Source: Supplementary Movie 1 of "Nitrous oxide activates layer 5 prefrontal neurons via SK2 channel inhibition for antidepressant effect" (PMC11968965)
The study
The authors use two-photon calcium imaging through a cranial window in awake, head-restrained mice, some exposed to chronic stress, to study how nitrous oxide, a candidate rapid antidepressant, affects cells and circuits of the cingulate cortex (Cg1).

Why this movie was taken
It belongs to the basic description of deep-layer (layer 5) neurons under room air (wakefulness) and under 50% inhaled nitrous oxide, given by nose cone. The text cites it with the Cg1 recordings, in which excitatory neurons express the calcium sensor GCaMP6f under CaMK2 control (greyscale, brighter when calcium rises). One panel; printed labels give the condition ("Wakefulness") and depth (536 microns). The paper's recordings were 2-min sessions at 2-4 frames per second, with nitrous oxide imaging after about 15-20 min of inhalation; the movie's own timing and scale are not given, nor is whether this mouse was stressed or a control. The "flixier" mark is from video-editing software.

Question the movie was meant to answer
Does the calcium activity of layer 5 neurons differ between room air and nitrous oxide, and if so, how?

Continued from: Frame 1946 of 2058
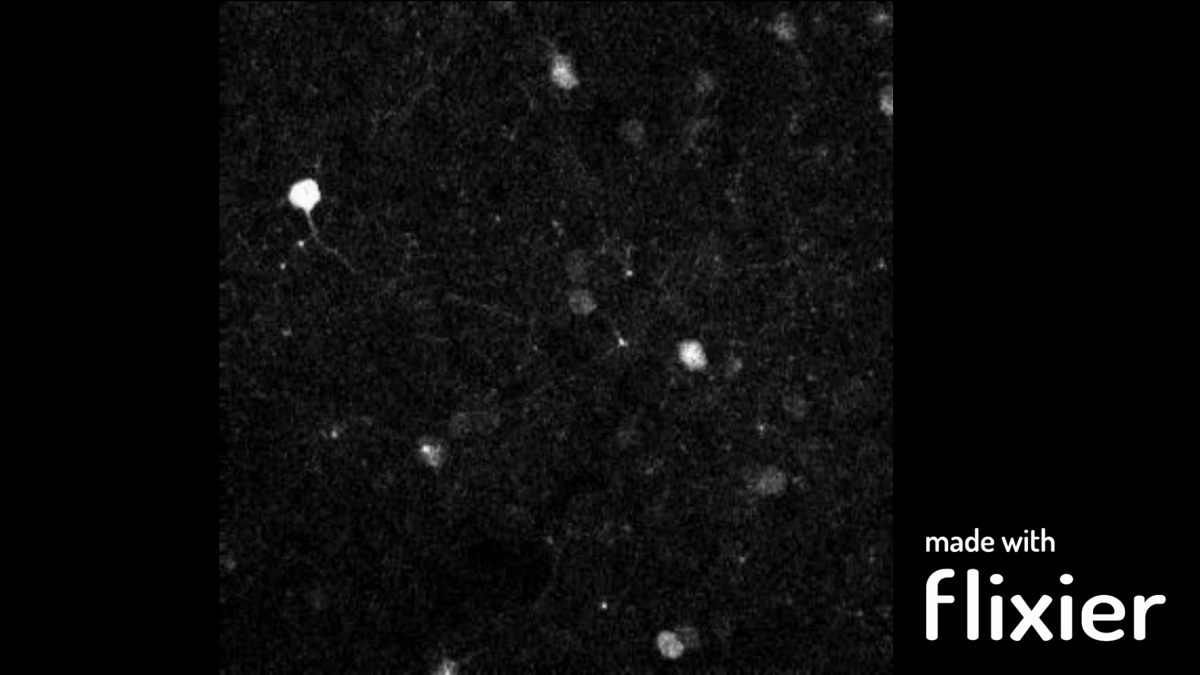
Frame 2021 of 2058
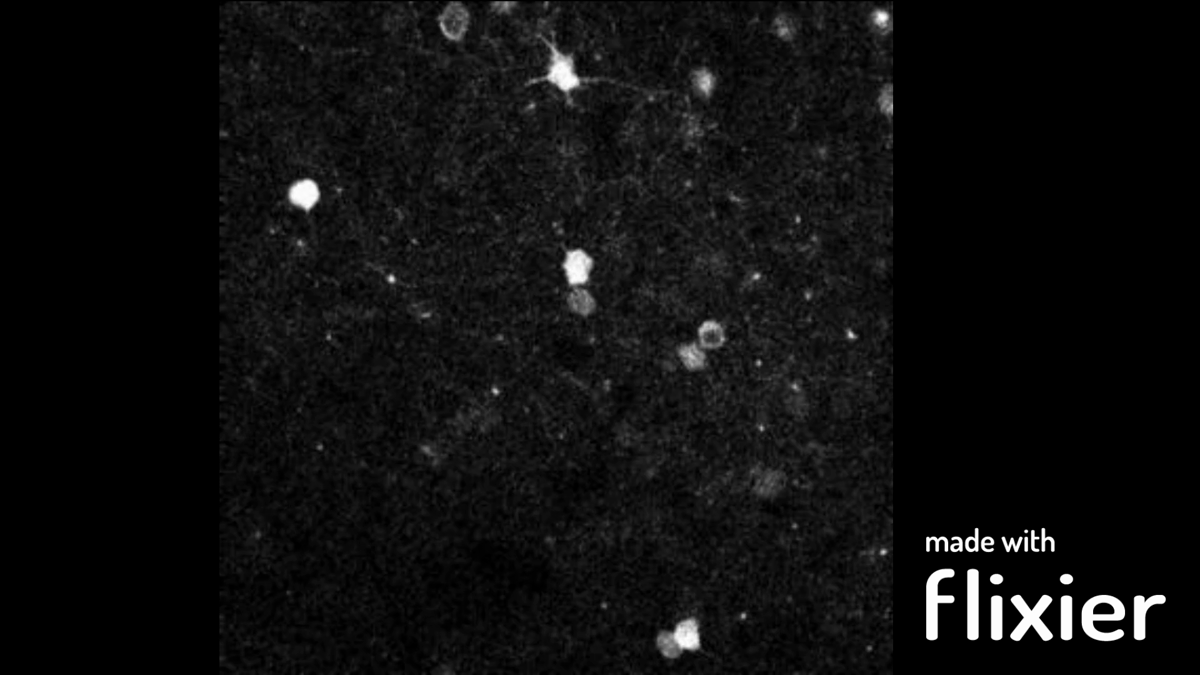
Under presumed nitrous oxide, the layer 5 population goes from a quiet phase into another staggered wave. The central pair's lower member fires first and almost alone. It brightens with a clear rim, then fades slowly as a disc brighter at its centre, which again suggests that calcium reaches nuclear sensor and clears slowly there. The distant soma loses its long process but stays clipped. One of the distant pair climbs strongly while the other rises only slightly, so the two do not simply alternate.

The central pair's upper member then lights as a ring and surges to saturation as fine neurites, an upper soma and a field-edge cell light up. The neurites thin out before the somata fade. This combination has appeared in earlier waves, strengthening the case for recurring shared input. Last, the multipolar cell re-fires with its dendrites, a soma touching the neighbour flashes, and ring-shaped somata emerge beside the neighbour and near the upper edge.

Refocusing may expose those rings, but not the matched cells' surges while the pair's lower member sinks. Both conditions show turnover, and resting structures line up between them, so the larger number of participants here is unlikely to be only a change of plane.

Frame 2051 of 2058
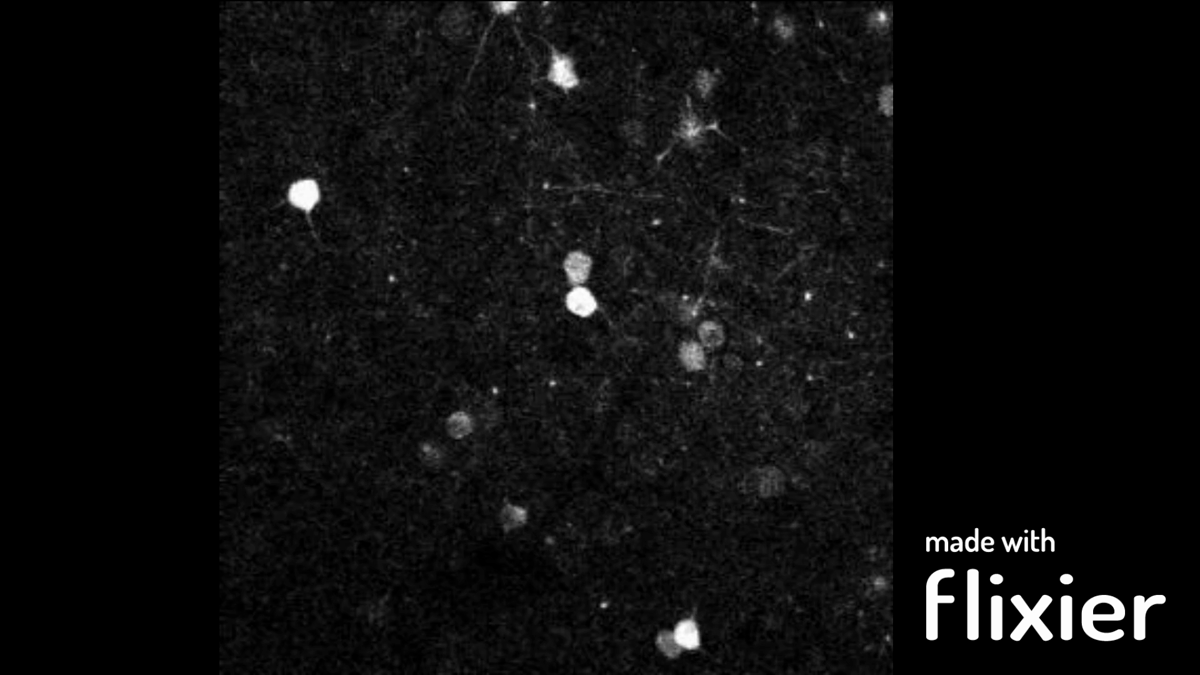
Under presumed nitrous oxide, the staggered layer 5 wave takes in new members as the movie ends, one of the most crowded groups of onsets in this recording. The multipolar cell loses its dendrites before its soma dims much, and the central pair's upper member sinks. The lower member then jumps to saturation, almost together with the ring-shaped cell beside the neighbour, a small soma next to it and the neighbour itself. The ring and small soma soon fade. The star-shaped cell reappears at this time with its dendrites and stays lit, so a near-common onset, perhaps from shared input, again leads to episodes of different length.

The cell across from the cluster and a small soma below it emerge next as rings, followed by a neuron at the field edge with long dendrites. Some of these somata start as rims and partly fill in, consistent with calcium reaching sensor in the nucleus after the cytosol. Refocusing may expose the newly visible dendrites, but not the pair's reversal.

Compared with room air, this recording shows more participating cells, while coincident onsets occur in both conditions. Weakened inhibition could explain the added recruitment, but one field in one animal cannot establish it.

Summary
Layer 5 excitatory neurons carry cingulate output to other brain areas. Their spikes admit calcium, GCaMP6f reports it, and clearance dims the signal, usually sooner in thin neurites than in somata. Brightness is therefore an indirect record of firing.

Each condition contains about 240 distinct images, which fits one complete 2-minute session at 2 images per second. If so, 100 video frames span about 12 seconds, and episodes lasting 50 to 100 frames are prolonged firing, not single transients.

Under room air (frames 1 to about 1026), a few neurons fired while most somata stayed faint. One bright neuron declined by frame 261. About seven scattered cells began or re-fired close together near frames 473–510, then dimmed one after another, with two re-firing by 781.

The recording labelled 50% nitrous oxide begins by frame 1029, after a cut, with many somata already bright and several soon fading. Staggered waves followed, including 1069–1130, 1485–1531, 1613–1661, 1833–1865 and 1985–2041, often with neurites lighting nearby. Between them, small groups or single cells fired. Some somata stayed bright for long stretches, yet most eventually dimmed. Cells dropped out and returned, so membership kept changing.

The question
The movie answers this partly. Activity differs: at an equal detection threshold, about 12 soma-sized bright spots are present at once under nitrous oxide against 4 to 5 in room air, and every sixth of the drug recording exceeds every sixth of the room-air one. Frame 1 against 1031 shows the contrast; 1069–1130, 1485–1531 and 1985–2041 show the fluctuations that indicate firing. The change is selective, since the central neuron was dimmer at 1031.

Resting structures match between recordings after a small sideways offset, and noise scales with brightness as before, so plane or detector gain alone is unlikely to explain it. A somewhat brighter background leaves a change in excitation power or out-of-focus signal possible, and clipping hides peaks. Clustered onsets are not unique to the gas, because room air had one at 473–510. One field, without washout or repeats, cannot establish a drug effect, its mechanism or any influence of stress. Weakened inhibition remains a guess, by analogy with ketamine, which suppresses prefrontal somatostatin interneurons [PMC6946708].

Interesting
1. Several somata brighten as rims, then fill and fade slowly as discs (1501–1561, 1633–1665, 1985–2033). Calcium probably reaches sensor inside the nucleus, where it could influence gene expression. GCaMP6f is known to accumulate in nuclei with long expression, with side effects [PMC5904127], so this may partly be an artefact of the sensor. Confidence is moderate. Separate nuclear and nucleus-excluded sensors would test this.

2. Cell onsets cluster in time more than when each cell's record is shifted at random, clearly under nitrous oxide and weakly in room air. Yet the cells then stay lit for different lengths of time (1501–1531, 2021–2051). Shared input may start episodes while each cell's own properties set their length. Confidence is moderate for the clustering, low for its source. Volumetric imaging, movement records and a glutamate sensor on these cells would help.

3. Touching somata sometimes swing in opposite directions (1069–1091, 1985–2041), as local inhibition might produce. Across all close pairs, however, changes are not negatively related and resemble those of distant pairs, so independent timing is enough to explain the examples. Slow decays make weak opposition hard to detect. Longer recordings should test coupling by distance, and whether silencing parvalbumin or somatostatin interneurons alters it.

